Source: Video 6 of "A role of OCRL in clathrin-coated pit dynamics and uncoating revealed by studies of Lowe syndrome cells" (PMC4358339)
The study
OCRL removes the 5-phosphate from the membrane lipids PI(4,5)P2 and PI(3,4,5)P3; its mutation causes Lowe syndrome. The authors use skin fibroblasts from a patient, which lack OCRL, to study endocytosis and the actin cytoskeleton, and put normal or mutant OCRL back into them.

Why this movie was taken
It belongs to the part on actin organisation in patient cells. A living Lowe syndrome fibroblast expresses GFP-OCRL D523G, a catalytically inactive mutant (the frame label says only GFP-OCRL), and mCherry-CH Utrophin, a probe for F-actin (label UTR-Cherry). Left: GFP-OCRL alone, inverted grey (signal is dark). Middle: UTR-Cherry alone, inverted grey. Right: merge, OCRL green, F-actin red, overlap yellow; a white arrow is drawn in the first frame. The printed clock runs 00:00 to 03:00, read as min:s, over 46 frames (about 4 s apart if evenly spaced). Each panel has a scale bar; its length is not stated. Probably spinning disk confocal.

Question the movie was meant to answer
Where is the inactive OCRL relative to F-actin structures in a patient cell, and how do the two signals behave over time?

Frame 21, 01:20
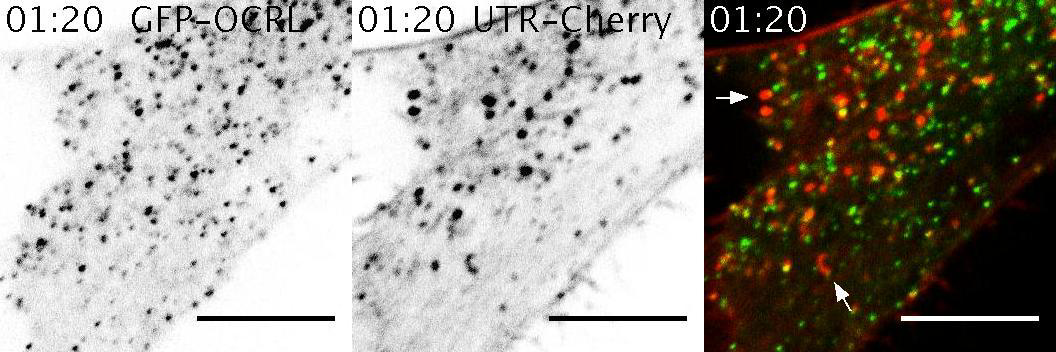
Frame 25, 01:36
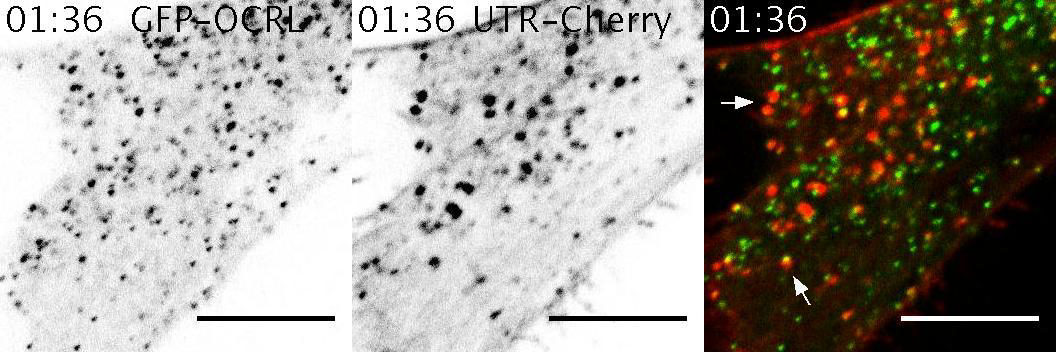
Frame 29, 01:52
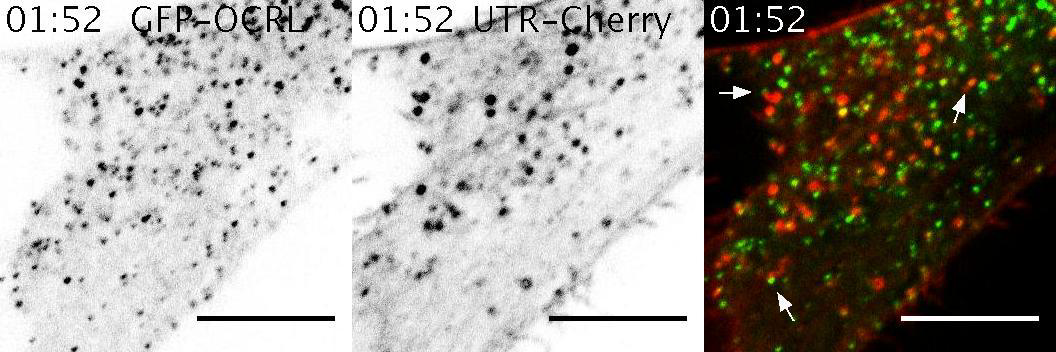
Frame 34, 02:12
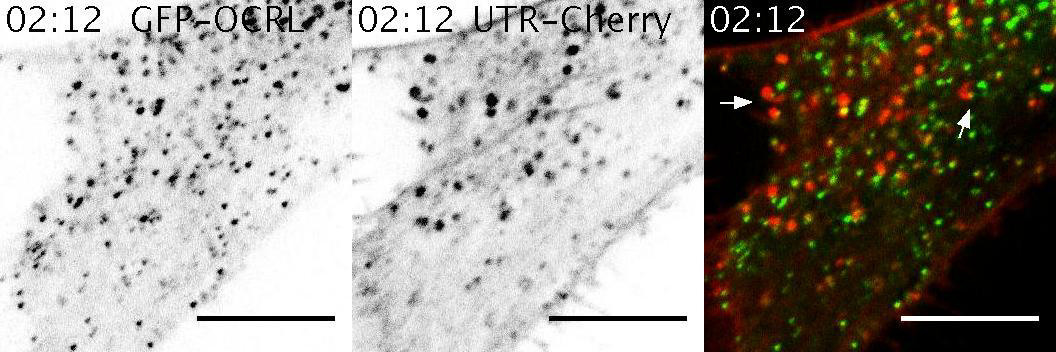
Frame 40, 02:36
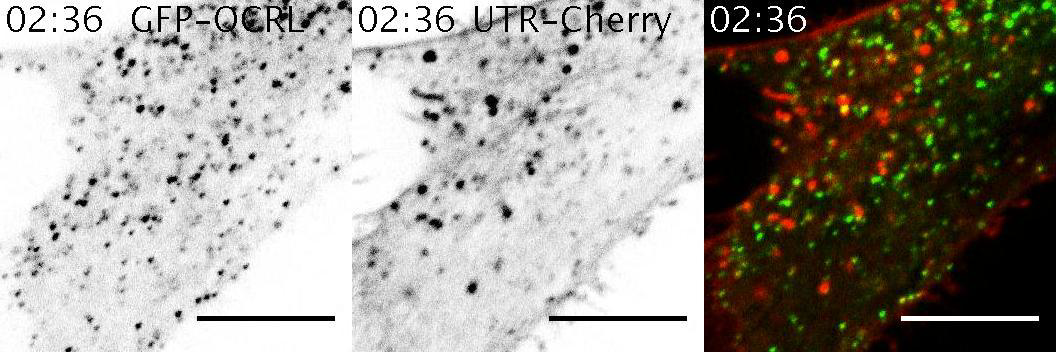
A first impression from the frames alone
One membrane body appears to convert from actin-rich to OCRL-rich over about a minute, then breaks up. Frames: at about 01:04-01:20 this body carries mainly actin with some OCRL. At 01:24-01:40 the two overlap. By 01:52-02:16 it is dominated by OCRL and becomes one of the brightest, elongated OCRL bodies in the area. Around 02:36 it looks like a small V or cluster, and only a smaller OCRL punctum remains by 02:52. The notes report OCRL rising as actin falls only for patches, where drift is likely; this body stays beside a fixed landmark, so it can be followed more securely. Knowledge: OCRL normally acts late, as PI(4,5)P2 is removed and the coat is shed. Inference: inactive OCRL may arrive after the actin phase on some membranes. That would make it a marker of the end of a burst there rather than a companion of comet growth, and would suggest actin can leave without OCRL activity, perhaps through another 5-phosphatase.

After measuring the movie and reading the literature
OCRL dots gather as one actin spot fades
One actin-rich spot that seemed to turn into an OCRL-rich body was joined by several separately visible OCRL dots while its actin faded; its own dot also brightened, and this cell shows no general rise of OCRL after actin loss, though a minority of such cases could be missed.

First, what cannot be tested: the movie has one focal plane and no membrane, cargo or lipid label, so neither the identity of these puncta nor the cause of actin loss is known. The event is 1 of 1, in one cell.

The first reader saw one membrane body go from actin-rich to OCRL-rich beside a stable landmark. The regional signals do that: actin in a 10-px disk peaks at frame 27 and OCRL at frames 34-36, about 30 s later, without a matching change of the whole cell.

Closer viewing shows more than one body. The actin focus already carries an OCRL punctum. Another approaches from above at frames 20-22, and further ones stand to its left, below and upper right at frames 27-30. Puncta nearby number one, then four, then one. Fits with single-punctum widths need four or five components through frames 27-38, and the integrated OCRL equals about 1.7, then 5, then 2.6 typical puncta. Thus much of the apparent conversion is arrival and optical overlap, and the break-up is dispersal. This is in part the refutation the first reader named.

One measurement favours that reader. The remaining punctum is 1.7-fold brighter than the starting one, as in only 9 of 55 long OCRL tracks for gains of 1.5-fold or more. Continuity through the crowd is inferred, but OCRL gain on the actin-bearing membrane is not excluded. Nor is a single larger vesicle with subdomains: the paper's Figure 7C shows a PI(4,5)P2 probe ringing vesicles when actin disassembles.

A general rule of OCRL rising after actin loss is not seen. Over 86 actin losses OCRL changes by -5.8 +/- 5.5, like its null. Rises above 30 occur in 18 of 85 losses against 8 of 63 mid-track controls, a small difference in the reader's favour; OCRL-poor foci gain OCRL, but mostly as controls do (+27.3 +/- 7.4 against +17.6 +/- 5.8). The test would catch a rise shared by half of losses, but would often miss one in a fifth. Lag correlations are weak and broad.

The suggestion of another phosphatase has no evidence here. The paper already places inactive OCRL at comet heads and shows that nucleating vesicles outlast transient actin loss. Late OCRL arrival at single pits is known. What remains is one crowded event, of low interest until seen in z-stacks with sparse labelling.

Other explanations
1. One larger compartment carrying several OCRL subdomains around shrinking actin (macropinosome-sized vesicle or plaque): about 15%. For: puncta around the actin at frames 28-30; source Fig 7C shows rings of a PI(4,5)P2 probe on intracellular vesicles after actin disassembly, displaced as actin reassembles; the text mentions rare larger comet vesicles. Against: the upper punctum approached from outside; no continuous rim; puncta disperse.
2. True conversion of one membrane as the main event (first reader): about 12%. For: the end punctum is 1.7-fold brighter as actin falls. Against: multi-punctum fits, 5 punctum equivalents, OCRL present throughout, no mean rise after 86 losses.
3. Focus change as sole cause: under 3%; neighbours do not all brighten and cell-wide OCRL spot contrast is steady (p99 111-120). As a source of some puncta it is part of the best explanation.
4. Bleaching, gain, sequential channel offset, repeated frames: under 2%.

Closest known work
PMC4358339 (source, opened): same cell type and probes; OCRL D523G at comet tips, arriving after clathrin begins to accumulate and persisting. Differs: no OCRL/actin order measured.
PMC3062526 (Taylor 2011, opened at passages), nearest for timing: OCRL1 and GAK are recruited only after scission, grouped as a post-scission module separate from the actin module, in NIH-3T3 cells. Differs: wild-type protein, single pits, short normal actin bursts.
PMC5674896 (Daste 2017, opened at passages): comets in OCRL deficiency need PI(4,5)P2/PI(3)P and SNX9; inactive-OCRL timing not seen in the passages read.
PMC7550850 and PMC8590015: seen as abstracts only; actin restored by a PI3K inhibitor in OCRL loss; Phafin2 with actin reorganisation on macropinosomes.
Left as new: at most one uncontrolled event of puncta gathering beside fading actin.

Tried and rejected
Loss- and gain-aligned OCRL with flipped and mid-track nulls: no mean rise after actin loss; limited power for minorities. Fixed-site lag: largest at -8 and 0 s (r 0.195, 0.179, difference not tested), small but positive at +8 to +32 s (0.064 to 0.032; sem 0.021-0.022), so it gives no sharp order. Search for similar sites: 16 at a chosen threshold, top 6 viewed. Control caveats: in Video 1 OCRL rises only 3.1 +/- 1.5 after SNX9 loss, a weak positive control for exactly this pattern, although SNX9 clearly precedes OCRL loss. Bleaching, gain, duplicates and landmark drift rejected. Data are display-processed 8-bit video of one cell; the two tracking runs give 86 and 85 losses from slightly different margins.

